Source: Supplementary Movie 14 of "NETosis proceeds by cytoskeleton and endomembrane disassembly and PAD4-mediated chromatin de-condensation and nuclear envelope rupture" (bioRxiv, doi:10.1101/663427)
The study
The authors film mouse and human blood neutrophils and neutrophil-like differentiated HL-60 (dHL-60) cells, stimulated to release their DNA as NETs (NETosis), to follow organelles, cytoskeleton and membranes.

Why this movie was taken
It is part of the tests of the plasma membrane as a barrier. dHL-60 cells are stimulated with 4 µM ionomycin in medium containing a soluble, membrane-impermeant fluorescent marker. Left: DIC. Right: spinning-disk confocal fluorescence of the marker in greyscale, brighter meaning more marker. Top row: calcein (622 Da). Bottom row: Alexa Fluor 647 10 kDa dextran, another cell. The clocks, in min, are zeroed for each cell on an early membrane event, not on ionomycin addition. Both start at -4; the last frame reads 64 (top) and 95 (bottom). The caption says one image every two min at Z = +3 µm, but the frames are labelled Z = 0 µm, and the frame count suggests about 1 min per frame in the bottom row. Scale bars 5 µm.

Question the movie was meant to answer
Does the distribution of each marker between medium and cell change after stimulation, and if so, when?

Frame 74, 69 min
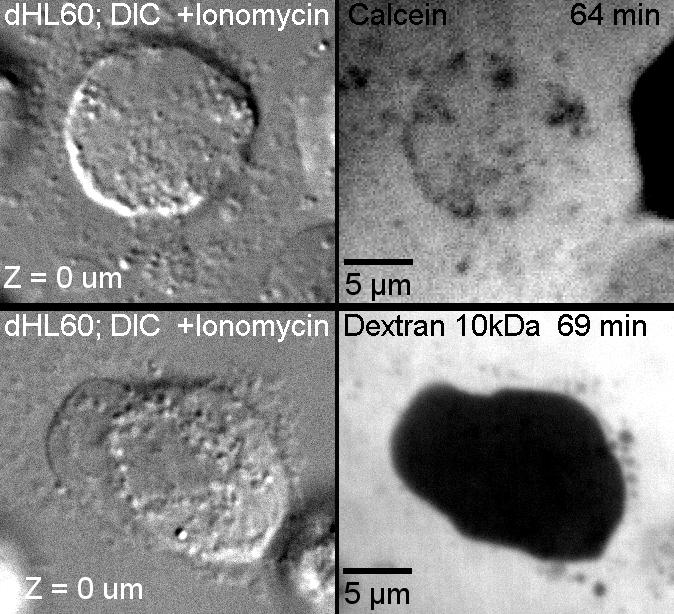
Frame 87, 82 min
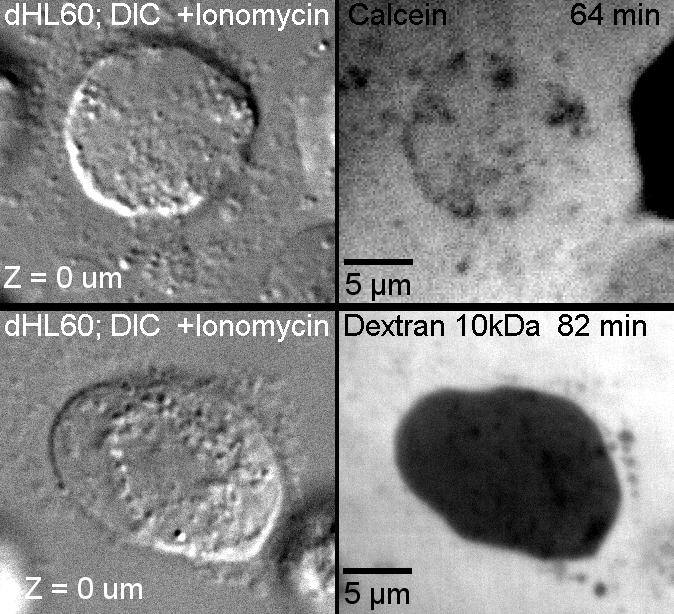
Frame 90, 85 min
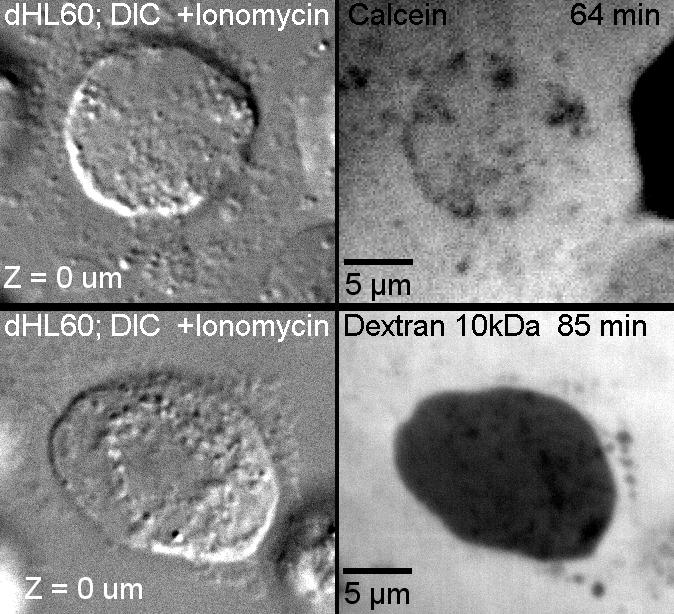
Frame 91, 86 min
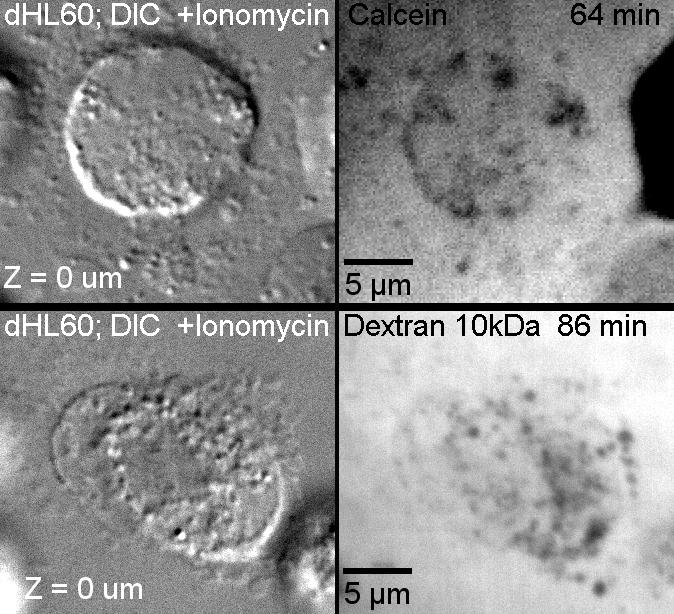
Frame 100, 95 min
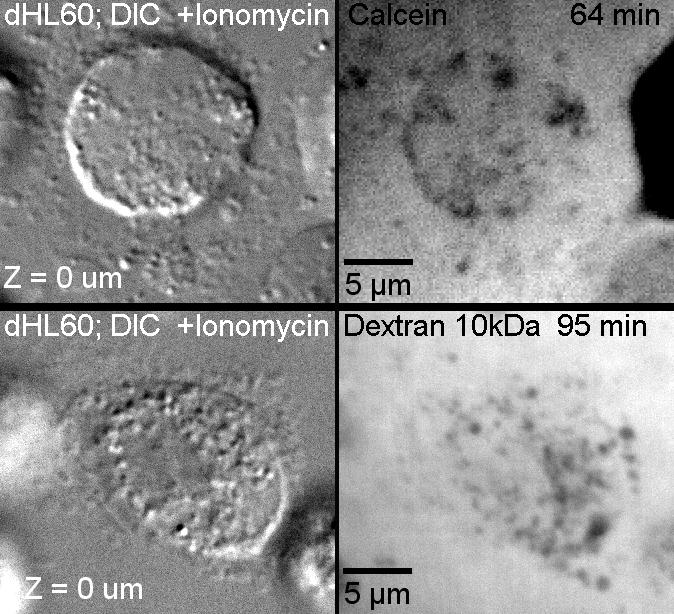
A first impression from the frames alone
10 kDa dextran seeps in at a nearly constant rate, then the cell fills within one minute. Frames: the interior lifts off black around 68-72 min, reaches about 6% of the medium level at 77 min, 12% at 82 and 15% at 85, then approaches the medium level at 86. The medium hardly changes. The seep runs at roughly 1% per minute and does not visibly accelerate before the jump. Inference: a hole that keeps growing should give a curve that bends upward. A steady trickle followed by a jump instead suggests two separate mechanisms, a few stable small openings and then a tear. This weakens the earlier idea in the notes that openings simply enlarge with time.

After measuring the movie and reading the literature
Dying neutrophil leaks slowly, then suddenly opens
In two filmed neutrophil-like cells, a 10 kDa sugar polymer leaked in slowly for about ten minutes or more and then filled most of the cell within a minute or two; the paper's own graphs already show this, and its cause was not tested.

Two tests that the claim needs could not be run: sampling in seconds around the step, and loss of a pore or rupture protein. A third, whether the seep excludes larger molecules, was run on the only cell with two dextrans and is not settled.

The first reader saw 10 kDa dextran trickle into an ionomycin-treated dHL-60 cell at a constant rate and then fill it within a minute, and inferred a few stable openings followed by a tear. The trickle and the jump are real. Before the jump, dark organelles appear inside the cell in the pattern seen afterwards; correlation grows from about zero before 67 min to 0.75 at 84. At 86 min the interior steps to its final level in one frame.

The numbers need correcting. Clipping to black hides the start and halves the fraction. Organelle contrast gives 34% filling at 85 min, at about 2% per minute; the authors' Fig. 4E agrees at 35% and rises from near 50 min. Constancy depends on the measure. Organelle contrast is linear at 73-85 min, as the reader said; grey level and the whole of Fig. 4E bend upward. So the argument against growing or accumulating openings does not hold over the whole seep, though a fading medium may exaggerate the bend.

A step after a ramp occurs in 2 of 3 dextran cells: this one and the dHL60 cell in Movie 15. The human PMN rises smoothly. In both dHL60 cells DIC edge contrast is kept through the seep and falls at the step, in 7 of 8 sectors each, mostly modestly. By inference, much of the cytosol leaves then. Fig. 4G shows 70 kDa flat during the 10 kDa ramp, but in the movie a baseline-subtracted 70 kDa signal rises to 0.15 and falls back to 0.08 before the step, so strict size exclusion is not shown. I hold two stages at about 60%; one opening that widens fast between frames remains a real rival.

The paper plots the ramp and step (Figs 4E, 4G) but describes a progressive increase in permeability and draws a single permeabilization stage (Fig. 8). It ties DIC loss to the onset of 10 kDa entry; here it goes with the step. Restrictive openings before sudden rupture are described for pyroptosis (PMC6294780). What is left is a timing detail in two cells. Unclipped 10 and 70 kDa traces at seconds resolution in many cells, with gasdermin or NINJ1 loss, would decide.

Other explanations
1. One growing opening with a fast last phase hidden between frames: about 30%. For: permeability rises throughout; 1 min sampling; the smooth PMN; possible early 70 kDa signal. Against: rate constant of the last 5 min only 1.4 times that of the 5 before.
2. Fixed stable pores, then a tear (first reader): about 15%. For: organelle contrast is linear at 73-85 min; the 10 kDa ramp in Fig. 4G slows rather than accelerates. Against: Fig. 4E over 46-85 min; constant-rate fit with onset AICc -92 v -131 for exponential growth.
3. Display or scatter artefact: under 5% for the seep itself, as an organelle pattern appears. Clipping did create the late onset and low percentages; flicker shared with the medium (r=0.91) explains dips such as 80 min.
4. Fading medium lifting the Fig. 4E ratio (Methods mention no background subtraction): may add part of that ramp and of its curvature; not separable here, so the 8-fold figure is uncertain.
5. Rounding at Z=0: footprint falls 31255 to 29266 px at 72-84 min and could brighten the rim; but grey rises by about 28 to 30 from rim to centre between 70 and 85 min.

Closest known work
- 10.1101/663427, source (opened): nearest. Plots both phases and reports size-ordered entry; does not separate them.
- PMC6294780 (opened, abstract and passages): single-cell pyroptosis in macrophages; restrictive openings and swelling, then sudden rupture with full permeability to proteins. Same order of events; other cell, stimulus and readout.
- PMC8720079 (opened, passages): dextran entry through GSDME in secondary necrosis, gradual before SYTOX staining, discusses growing pores; flow cytometry, no single-cell step.
- PMC5682879 (opened for keyword search only, no match; abstract read): permeability and lysis separable in pyroptosis.
- PMC10657445 (same; abstract read): swelling-activated NINJ1 permeabilization; a candidate for stage two, untested here.
- PMC6138659 (listing only): chromatin swelling drives NET release.
Left as new: only the timing detail that DIC loss goes with the step, not with the start of 10 kDa entry (2 of 2 dHL60 cells).

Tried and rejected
- Display grey over medium as the filled fraction: black clipping halves it.
- Unregistered organelle contrast: fell to 0.25 at 85 min; local registration gave 0.336.
- First claim that 70 kDa stays at baseline in Movie 15 (raw measure about 0.2 throughout): withdrawn after baseline subtraction; only Fig. 4G supports it.
- First DIC measure on one arc (20.9 to 15.7): replaced by the whole perimeter, where the fall is smaller. In Movie 15 single-edge regions were mixed: the right edge showed no clear drop.
- Intact neighbour as offset control: none usable in the dextran row.
- Entry site from the gradient: rise near uniform, and 1 min is slow against diffusion across a cell (established knowledge).
- Swelling: footprint shrinks and rounds; volume cannot be told.

